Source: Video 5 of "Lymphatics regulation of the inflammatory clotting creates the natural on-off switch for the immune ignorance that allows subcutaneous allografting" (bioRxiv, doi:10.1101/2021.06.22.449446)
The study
The authors study how lymphatic collecting vessels of mouse ear skin keep lymph fluid, and test whether blocking these vessels affects the fate of tissue grafted under the skin. Lymphatics can be blocked by photodynamic therapy (light-activated Visudyne).

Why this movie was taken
It illustrates the graft assay. A newborn (1-2 days old) mouse heart is cut in half and a piece is placed in a pocket between the cartilage and the dorsal skin of a recipient mouse's ear. Grafts are inspected daily through the intact skin under brief isoflurane anaesthesia. This is a single greyscale view of the skin surface, with no fluorescent marker described. The caption does not say whether the graft is from the same or a different strain, whether the ear had photodynamic therapy, or the day after grafting. No label marks the graft. Images were taken about every 0.2 s for about 10 s; the printed clock runs from 0.000 to 10.194 s. No scale bar.

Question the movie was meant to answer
Does the grafted heart tissue show any activity visible through the skin, and if so, where and with what timing?

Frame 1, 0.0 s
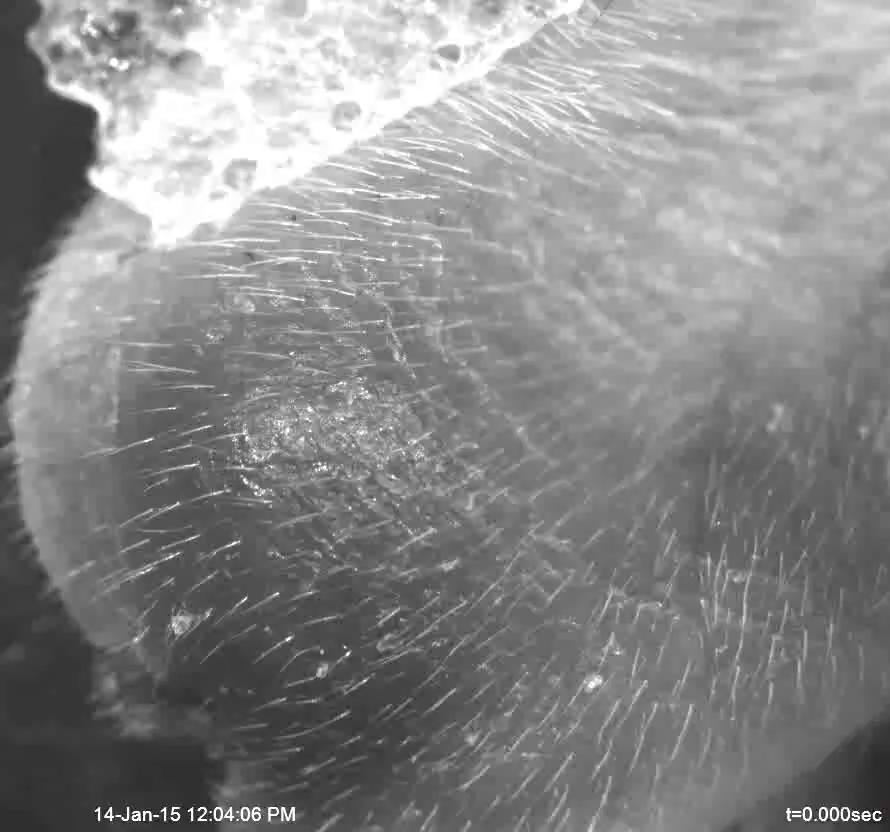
The subject is a living mouse ear, a thin sheet of haired skin on either side of cartilage, with a piece of newborn heart pocketed under the dorsal skin. Heart muscle needs no nerves to beat: pacemaker-capable cells depolarise spontaneously, and gap junctions spread each action potential so that calcium release shortens the cardiomyocytes together. A half heart cut from its coronary supply must first survive on diffusion, then on vessels joined to or grown from the host. Visible beating would therefore report living, electrically coupled muscle, while its loss in this kind of assay usually signals ischaemia or, in a mismatched host, immune rejection. Lymphatics matter because they drain fluid and carry graft antigen and dendritic cells to the lymph node.

The graft itself cannot be identified with certainty. The broad darker area inside the paler ear margin may be skin over the graft or blood-rich tissue, and the rough, glistening patch within it is probably scaling or healing epidermis. Hair covers most of the surrounding skin, and I see no obvious open wound.

One still cannot show contraction. The test is whether a local patch moves rhythmically, independently of the host's breathing, which would shift the whole ear. Sampling at 0.2 s can resolve rhythms only below about 150 per minute.

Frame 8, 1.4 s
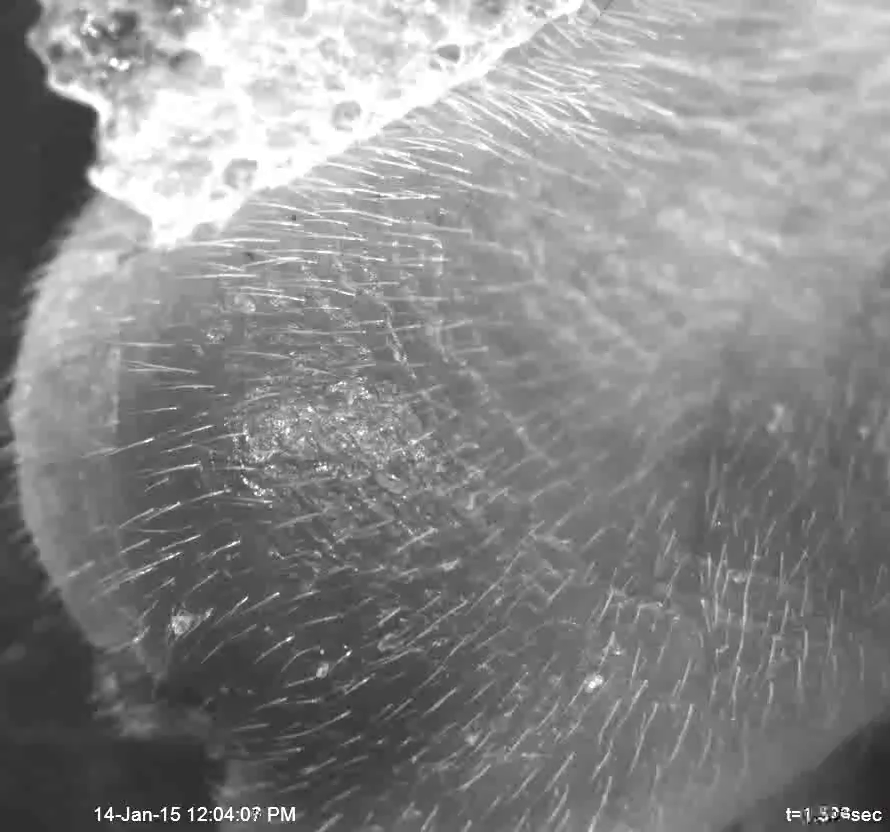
The grafted heart muscle probably twitches once in these 1.4 s, at about 0.8 s. For one or two samples the scaly patch shifts toward the ear margin while the hairs between it and the margin, and those on the other side of the patch toward the lower ear edge, shift toward the patch; all then return. The skin is thus drawn together toward the margin-facing edge of the patch, as a small piece of muscle shortening beneath the dermis would do. The movement is only about a tenth of a hair's width, so it shows first as a flicker of the glints on the scale.

The host's breathing or a nudge to the ear would carry these places in one direction, whereas here they move in opposite directions, and the skin near the ear base and the ear margin show no matching jump. One twitch cannot establish a rhythm, and the muscle rests for the remaining 0.6 s.

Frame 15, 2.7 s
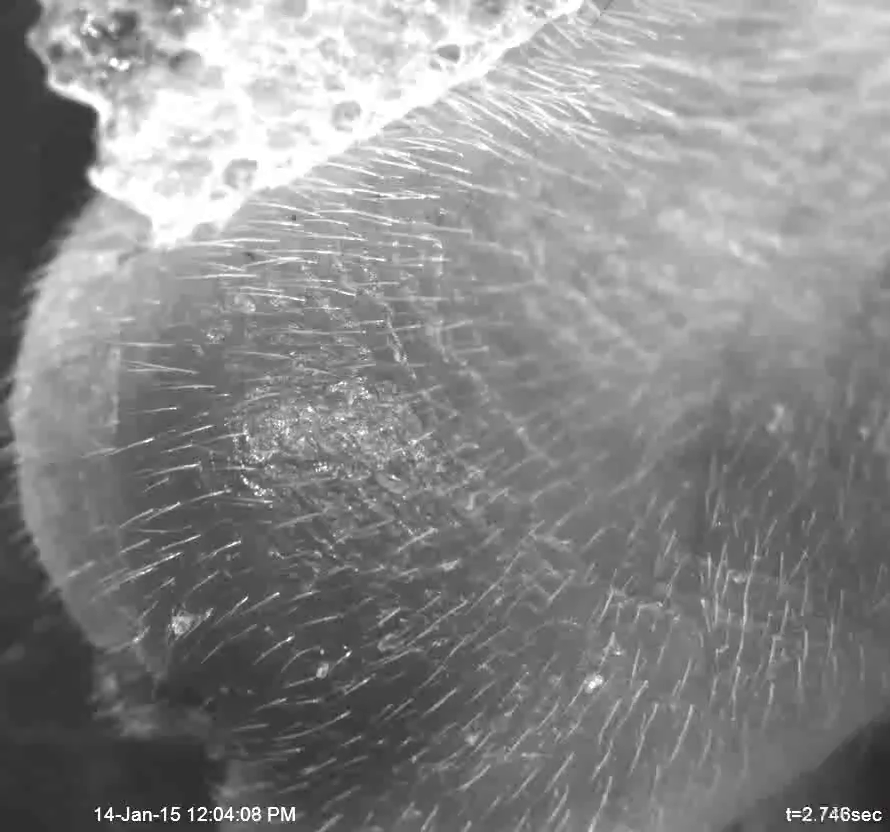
The graft probably contracts a second time, at about 2.0 s, roughly 1.2 s after the first. The scaly patch again moves slightly toward the ear margin, the hairs facing it move inward, and the hairs on its far side, toward the lower ear edge, are pulled toward it. The same place and the same pattern of pull argue for one fixed source under the skin, most simply the piece of heart muscle relaxing fully and then firing again.

Between the two twitches the skin settles back, so the active phase is short, probably 0.4 s or less, and the rest longer. The host's breathing should rock the ear as a whole, but the ear base and margin do not move with the twitch. Two events give one interval, enough to suspect a pacemaker within the graft but not to call it regular.

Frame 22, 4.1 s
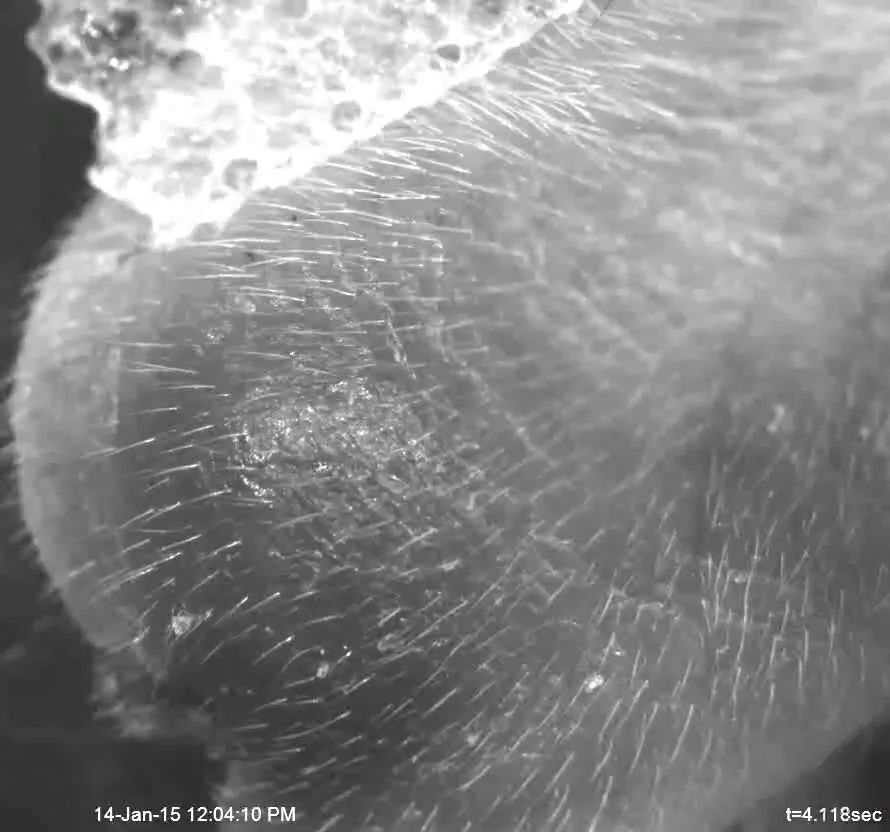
The heart muscle keeps beating, with a weak twitch at about 2.9 s and a clearer one at about 4.1 s. Four beats now come about 1.0 to 1.2 s apart, a spread that the 0.2 s sampling alone could produce, so the graft is probably driven by a steady pacemaker of its own at roughly 55 per minute. At each beat the patch is pulled toward the margin while the hairs facing it are drawn in.

That rate by itself does not exclude breathing: mice under isoflurane took 80-90 breaths per minute in light and 40-45 in deep anaesthesia in one study (PMC10769950). The geometry does the work, because only the patch and the skin next to it move, and toward each other. The weaker beat at 2.9 s may be a twitch caught away from its peak rather than a weaker contraction.

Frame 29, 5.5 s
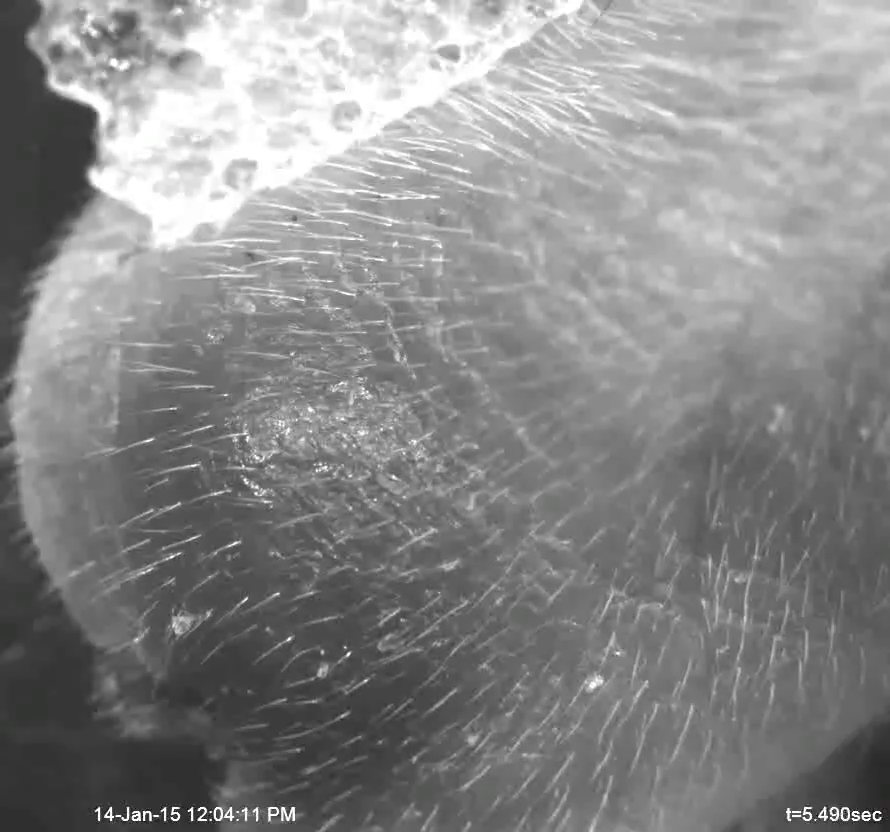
The graft probably beats once more, at about 5.1 s, about 1.0 s after the previous beat, so the rhythm holds. This one is small: the scaly patch shifts toward the ear margin as before, but the hairs around it barely follow. Between beats the skin is quiet, with no sign of fibrillation-like quivering or of a second focus firing out of step.

A steady interval with a varying pull is what brief twitches sampled every 0.2 s would give, since some samples fall at peak shortening and others on the way up or down. A real change in the strength of contraction, from one beat to the next, cannot be excluded. The regular timing is itself informative: it suggests that the surviving cardiomyocytes are electrically coupled and follow one pacemaker site rather than firing independently.

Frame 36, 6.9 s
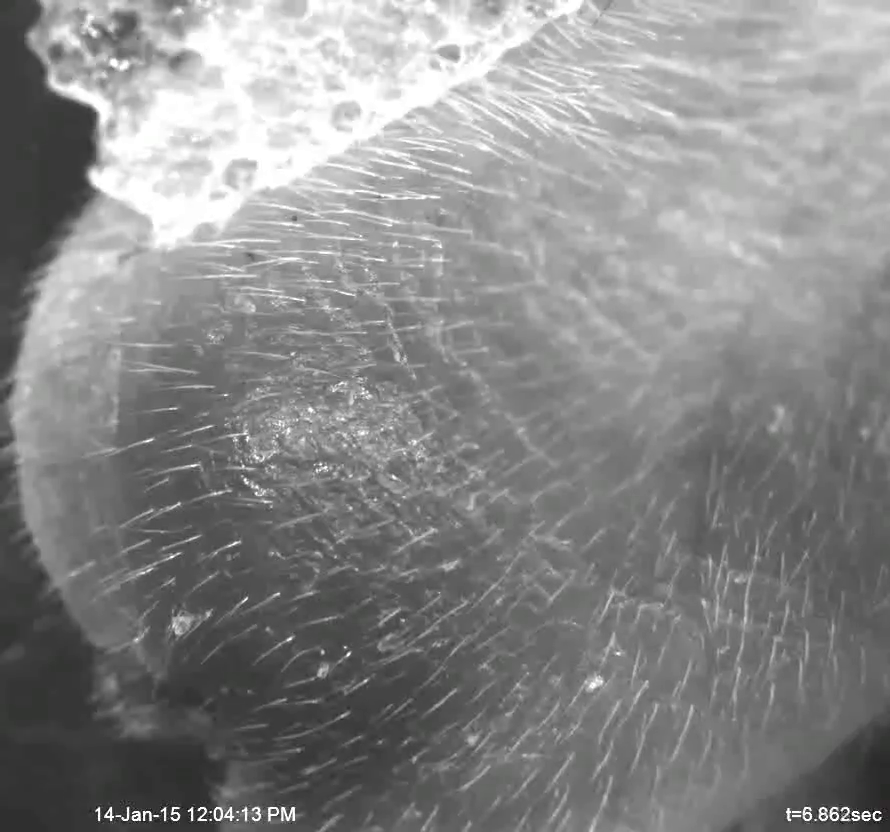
The graft contracts strongly at about 6.3 s, about 1.2 s after its last beat. The scaly patch moves toward the ear margin while the hairs between patch and margin, and those on its far side toward the lower ear edge, move toward it, by about a tenth to a fifth of a hair's width. The glints on the scale dim and return with this movement, so at least part of their flicker reports the skin tilting over shortening muscle.

By 6.9 s the skin has settled again. The beat shows that the muscle can still shorten hard enough to strain the overlying dermis, which means that its cells must be supplied with oxygen and their membrane and calcium cycling must work. It does not tell whether the supply is diffusion or new vessels, nor whether the graft is matched to its host.

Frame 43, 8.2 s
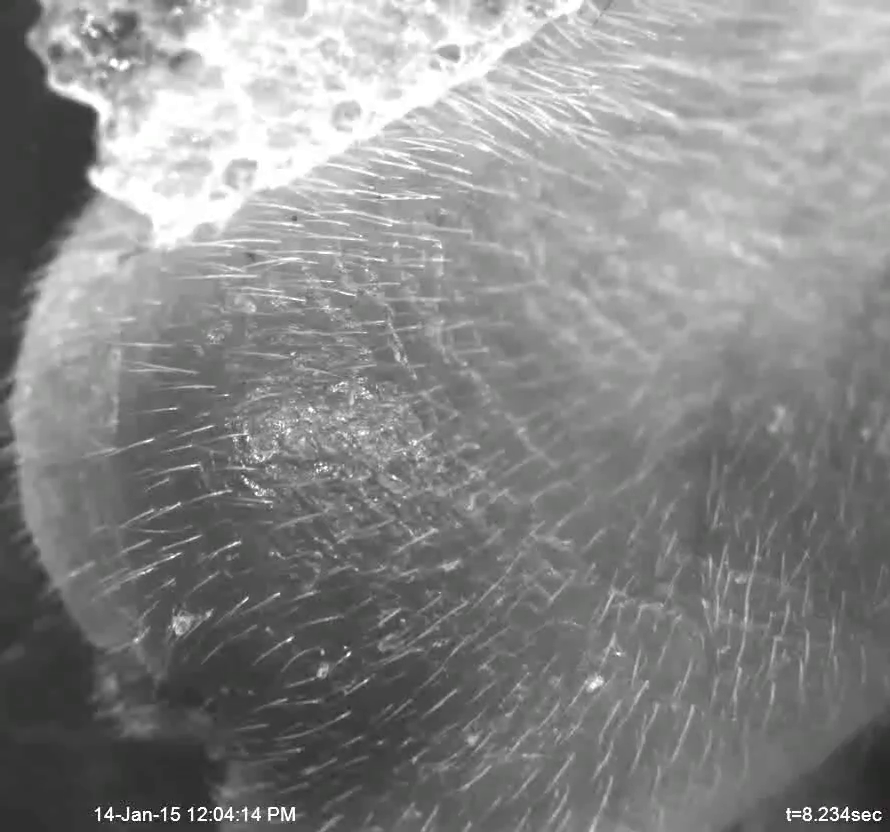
The graft beats again at about 7.3 s, about 1.0 s after the strong beat, and rests for the rest of the interval. The patch and the hairs facing it once more move toward each other, with a smaller pull than at 6.3 s. Seven beats in the same place and on the same schedule now make random flicker of the shiny epidermis an unlikely source, and the hairs, which are not scale, take part in the movement.

The rate needs one caution. With a sample every 0.2 s, a muscle beating near 250 or 360 times per minute could look like one beating about 55 times per minute, as a spinning wheel seems slow in film. The simplest reading is a slow pacemaker, which would fit half a heart that may lack a working sinus node, but that is a guess.

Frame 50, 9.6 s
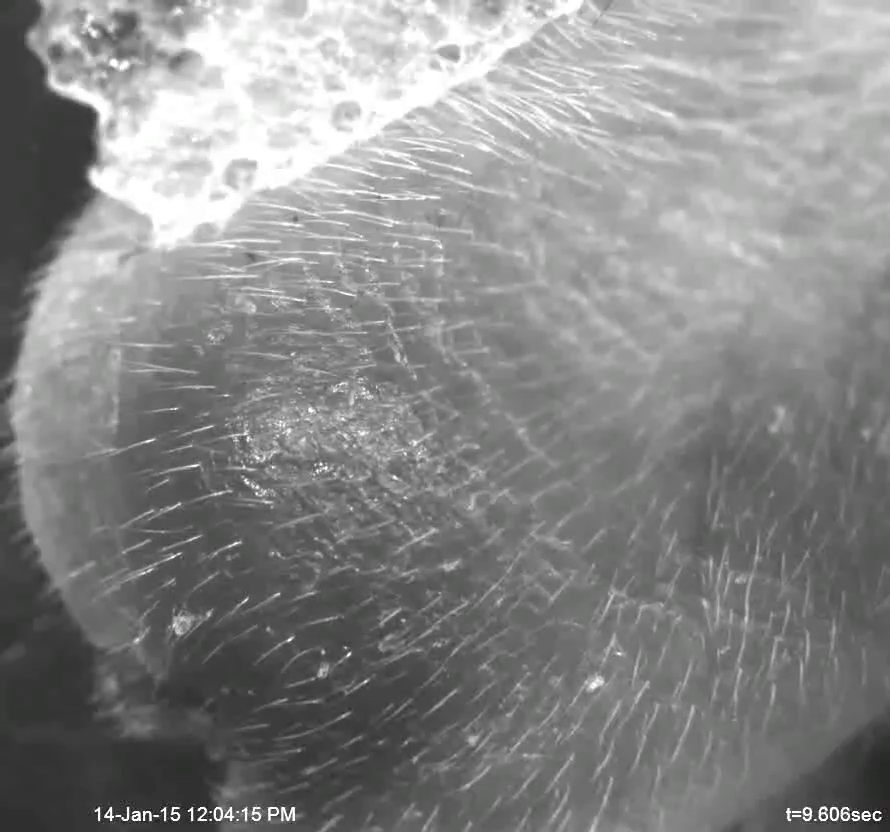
The graft beats twice in this interval, at about 8.4 and 9.4 s, and the second is among the strongest of the recording. At 9.4 s the scaly patch jumps toward the ear margin, the hairs between it and the margin move inward, and the hairs on its far side, toward the lower ear edge, are drawn toward it. By 9.6 s the skin has relaxed, so a view at 9.6 s alone would show a quiet graft.

Nine beats have now come at a mean spacing of about 1.08 s, near 56 per minute, with no missed or extra beat that I can identify. The strength has not faded over these seconds. Such constancy fits intrinsic pacemaking in coupled heart muscle. The host's breathing could have a similar rate, but it should not pinch one patch of skin while the ear base and margin show no matching jump.

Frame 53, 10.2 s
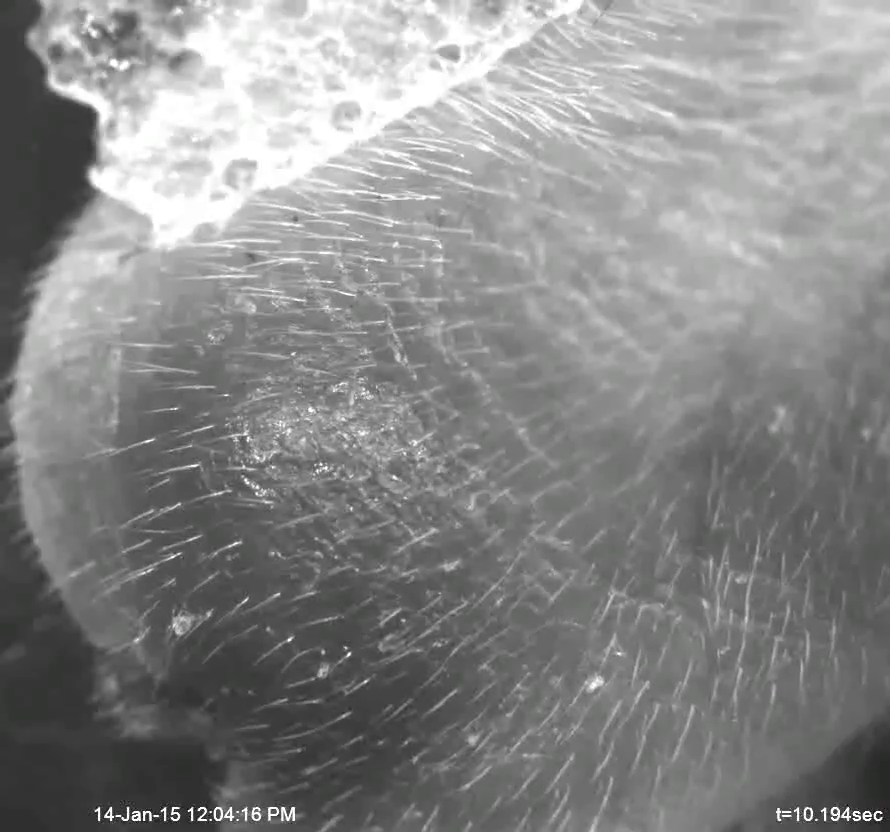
The graft rests during these last 0.6 s, between beats. The patch and the hairs around it stay together, with none of the converging movement seen at 9.4 s. At a spacing of about 1.08 s the next beat would fall near 10.5 s, just after the recording ends, so the quiet is the expected relaxed phase and not an arrest.

The ear has also crept slowly, by roughly half a hair's width over the 10 s, past the still material that lies against it. That creep is smooth and shared by the whole ear, so it probably reflects the host relaxing or the ear settling and is separate from the beat.

The graft is therefore most likely alive and contracting at the end. An electrical recording from the ear beside one from the host's chest would confirm that the rhythm is the graft's own and give its true rate.

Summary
A piece of newborn heart can beat without nerves because pacemaker-capable cardiomyocytes depolarise spontaneously and gap junctions spread the signal, so calcium release shortens the cells together. Under ear skin, the muscle must survive first on diffusion and then on a host blood supply, and in a mismatched host it must also escape immune rejection. Host lymphatics may influence that outcome by draining fluid and carrying antigen and dendritic cells to the lymph node.

From 0.0 to 10.2 s, a small area of skin twitches nine times, at about 0.8, 2.0, 2.9, 4.1, 5.1, 6.3, 7.3, 8.4 and 9.4 s. At each twitch the scaly patch moves toward the ear margin while the hairs facing it are drawn inward in the clearer beats, by no more than about a fifth of a hair's width, and the skin then relaxes. The ear base and margin do not jump with it; the whole ear only creeps slowly. This is most simply living, electrically coupled heart muscle shortening under the dermis.

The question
Yes: the graft very probably beats, and the beat is visible through the skin, although it is small. It is centred on the scaly patch and its margin-facing edge, and it reaches the hairs toward the margin and those on the far side of the patch, toward the lower ear edge. The mean spacing is about 1.08 s, near 56 per minute, and no beat is clearly missed or added. Compare 6.3 and 9.4 s, near peak shortening, with 6.9 and 9.6 s, when the skin has relaxed. Two limits remain. Samples 0.2 s apart cannot exclude a true rate near 250 or 360 per minute that only looks slow. Mice under isoflurane can also breathe near this rate (40-45 per minute in deep and 80-90 in light anaesthesia, PMC10769950), but breathing should carry the ear as a whole and not pull neighbouring skin together. The movie does not say whether the graft is matched to the host, how old it is, or whether the lymphatics were blocked.

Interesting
1. The skin converges on the margin-facing edge of the scaly patch at the clearer beats. The graft may be attached to the dermis there, so that shortening muscle pulls the skin in from several sides. My confidence is moderate. Faster imaging of the same ear followed by histology of the pull centre would test it.

2. The interval is steady but the pull varies, being strongest at about 0.8, 6.3 and 9.4 s and weak at 2.9 and 5.1 s. Brief twitches caught at different phases would explain this, but true beat-to-beat changes in force are possible. Imaging at 50 frames per second or more, with electrical recordings from ear and chest, would separate them, fix the true rate and exclude the host's pulse or breathing.

3. The beating skin lies within the darker area inside the ear margin, and its patch is rough and sparsely haired. Blood-rich tissue or the graft could absorb light there and healing could leave scale, though ear curvature or the backing could also darken it. My confidence in a vascular cause is low. Perfusion imaging with an intravenous tracer, compared with the opposite ear, would test it.

